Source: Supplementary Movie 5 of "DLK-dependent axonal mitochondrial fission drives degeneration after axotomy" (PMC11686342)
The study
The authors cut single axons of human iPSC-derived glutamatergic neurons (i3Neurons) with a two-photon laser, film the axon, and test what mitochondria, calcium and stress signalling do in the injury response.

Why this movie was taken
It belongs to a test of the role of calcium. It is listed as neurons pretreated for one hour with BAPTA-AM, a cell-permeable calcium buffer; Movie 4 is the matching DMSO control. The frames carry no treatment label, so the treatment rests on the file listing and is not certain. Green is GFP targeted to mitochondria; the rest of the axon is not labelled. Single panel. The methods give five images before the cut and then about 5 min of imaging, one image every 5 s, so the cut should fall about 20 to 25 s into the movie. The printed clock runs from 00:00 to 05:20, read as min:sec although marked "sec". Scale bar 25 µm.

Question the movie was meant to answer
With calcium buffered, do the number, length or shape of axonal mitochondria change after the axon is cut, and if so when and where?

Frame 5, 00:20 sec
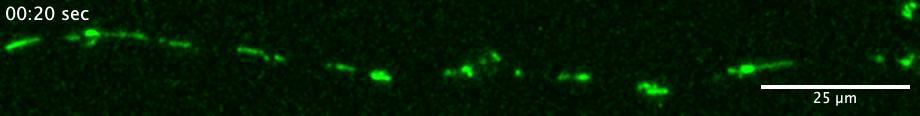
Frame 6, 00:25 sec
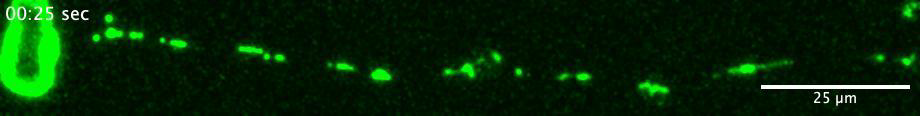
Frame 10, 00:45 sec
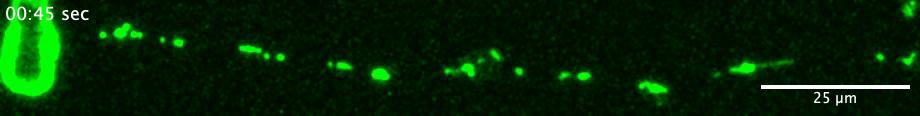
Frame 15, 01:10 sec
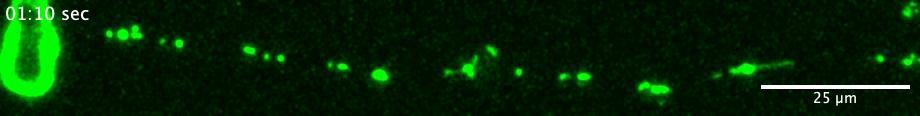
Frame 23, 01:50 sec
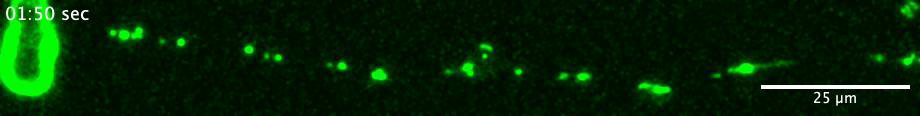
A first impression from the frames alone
Two rods 15 µm apart round up together after a lag of about 30 s. Seen: both rods keep their length at 00:45, begin to shorten within about 10 s of each other near 00:55, and are dots by about 01:35 with no visible shed fragment. Inference: a front moving at constant speed from the cut would not obviously give a 30 s wait followed by near-synchrony. It would fit a shared threshold being crossed over a whole segment, for example in matrix calcium load, membrane potential or permeability transition. Rounding without pieces also points to swelling or contraction rather than fission. It matters because the calcium buffer may unmask a lag too short to see in control axons.

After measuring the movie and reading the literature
Cut axon: nearby mitochondria shrink to dots
In one cut axon listed as calcium-buffered, two rod-shaped mitochondria shrank to dots without any visible new pieces, but not in step with each other, and the same shrinkage and similar delays are seen in axons without the buffer.

What could not be tested comes first. No movie shows calcium and mitochondria together, none reports membrane potential or DRP1, and there is one BAPTA mito-GFP axon. Cause and mechanism are therefore open.

Seen: after the cut in Movie 5, both named rods become dots, A from 4.5 to 1.6 µm and B from 3.1 to 1.6 µm, and neither window gains an object. Counting the rod at 26 µm, 3 of 3 rods that become dots do so without a resolved split. The dots next to A and B were there before the cut. Not every mitochondrion behaves so: the long tubule beside the lesion is in pieces by the first post-cut frame, and particle counts stay flat at a high threshold but rise at two lower ones. Small fragments cannot be excluded.

The claimed timing is only half right. A does wait, its end holding still to 00:45 and retracting by 00:55. B is already shorter by 00:45 and declines smoothly. Half-times are 35-36 s and 41-45 s, with non-overlapping intervals at both thresholds. Onsets overlap and cannot be ordered at 5 s per frame.

Among its neighbours the pair is ordinary. Half-times are 7, 35, 41 and 57 s at 26, 36, 54 and 59 µm, 4 of 4 in order, and time constants lengthen too; onsets are not ordered. At 104 µm there is no shortening in five minutes. This looks like a response that weakens and slows with distance; a shared threshold over a segment is not needed, and a constant front is not shown.

A lag is not special to BAPTA: 5 of 11 rods in DMSO Movie 4 and 2 of 14 in Movie 1 wait at least 15 s, though Movie 1 is faster near the cut. In BAPTA calcium Movie 3 a weak rise creeps outward, half-rise 18 s at 37 µm and 33-38 s at 52 µm. That could pace A and B, but it also reaches 80-100 µm within three minutes, where the Movie 5 rod does not shorten, and DMSO rods wait although calcium rises within one frame.

The source reports rapid shrinkage and says BAPTA prevents fission, by particle count; its BAPTA image, from this axon, shows the dots. A count cannot register a rod becoming one dot. Shortening to a sphere without fission is known after uncoupling (PMC5762872), and axotomy shortening through Drp1 and mitochondrial calcium uptake is known (PMC8209475). What is left is small: rounding without a resolved split in one BAPTA-listed axon. Swelling, permeability transition and potential remain untested, and the saturated display and brightening at the cut limit width and mass measures.

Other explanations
1. One threshold crossed over a whole segment (first reader): about 10%. For: A pauses; onset intervals of A and B overlap. Against: B is already shorter by 00:45, rates differ, half-times are ordered; only two rods.
2. BAPTA unmasks a lag hidden in controls: about 10%. For: Movie 1 rods out to 80 µm reach half-length within about 11 s, against 35-57 s at 36-59 µm in Movie 5. Against: 5 of 11 rods in DMSO Movie 4 wait 26-62 s; Fig. 1e shows changes at 45-185 s. One axon per condition.
3. Fission with unresolved pieces in at least one of the two rods: about 25%. For: A's end lobe (x 257-262) vanishes at frames 11-13; lower-threshold counts rise; the tubule near the lesion does break. Against: no object is added in either window, and A's neighbour dot pre-dates the cut.
4. Swelling or permeability transition: about 15%, untested. No clear rise in B's width; A's minor axis goes from about 1.5 to 1.8-1.9 µm in a saturated, blurred display, which neither supports nor excludes it.
5. Focus, gain or saturation artefact making the rounding: about 5%; rods at different places change at different times and far ones keep their shape.

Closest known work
Nearest opened: PMC5762872. After CCCP, tubular mitochondria shorten along the long axis into spheroids, starting within tens of seconds and ending within minutes, without fission, also in Drp1-knockout cells. Same shape change and time scale; differs in trigger, cell type, and no cut or calcium buffer.
PMC8209475 (opened): axotomy shortens axonal mitochondria, Drp1- and MCU-dependent; read as fission; no BAPTA rounding or per-rod timing.
PMC11686342 (source, opened): shrinkage and fission wave.
Not opened, abstract only: PMC6798875 (Miro1 and calcium-induced shape transition), PMC4282704 (capsaicin, calcium and shorter axonal mitochondria). PMC9915495 (preprint) not opened.
Left as new: only that 3 of 3 rods that became dots did so without a resolved split in one axon listed as BAPTA-treated, with timing graded by distance.

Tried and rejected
Constant-speed front: a line through four half-times gives 1.25 s per µm with residuals up to 9 s, but I no longer claim a front, because onsets are not ordered and far rods do not follow. Naive length of A and automatic windows: neighbours merge, unstable. Shed-mass test by total intensity and swelling by width: undecided because of saturation. Far-rod fits in a check: for weak or absent changes the fitted half-times are meaningless (E: 14 or 33 s with no shortening), and F depends on threshold (91 or 241 s) as its tail dims. Calcium timing was stable to band width (3, 5, 7 px): half-rise 18, 33, 33-38, 58 s at 37, 45, 52, 60 µm. Onsets fitted at -5 to 0 s mean no resolvable lag.

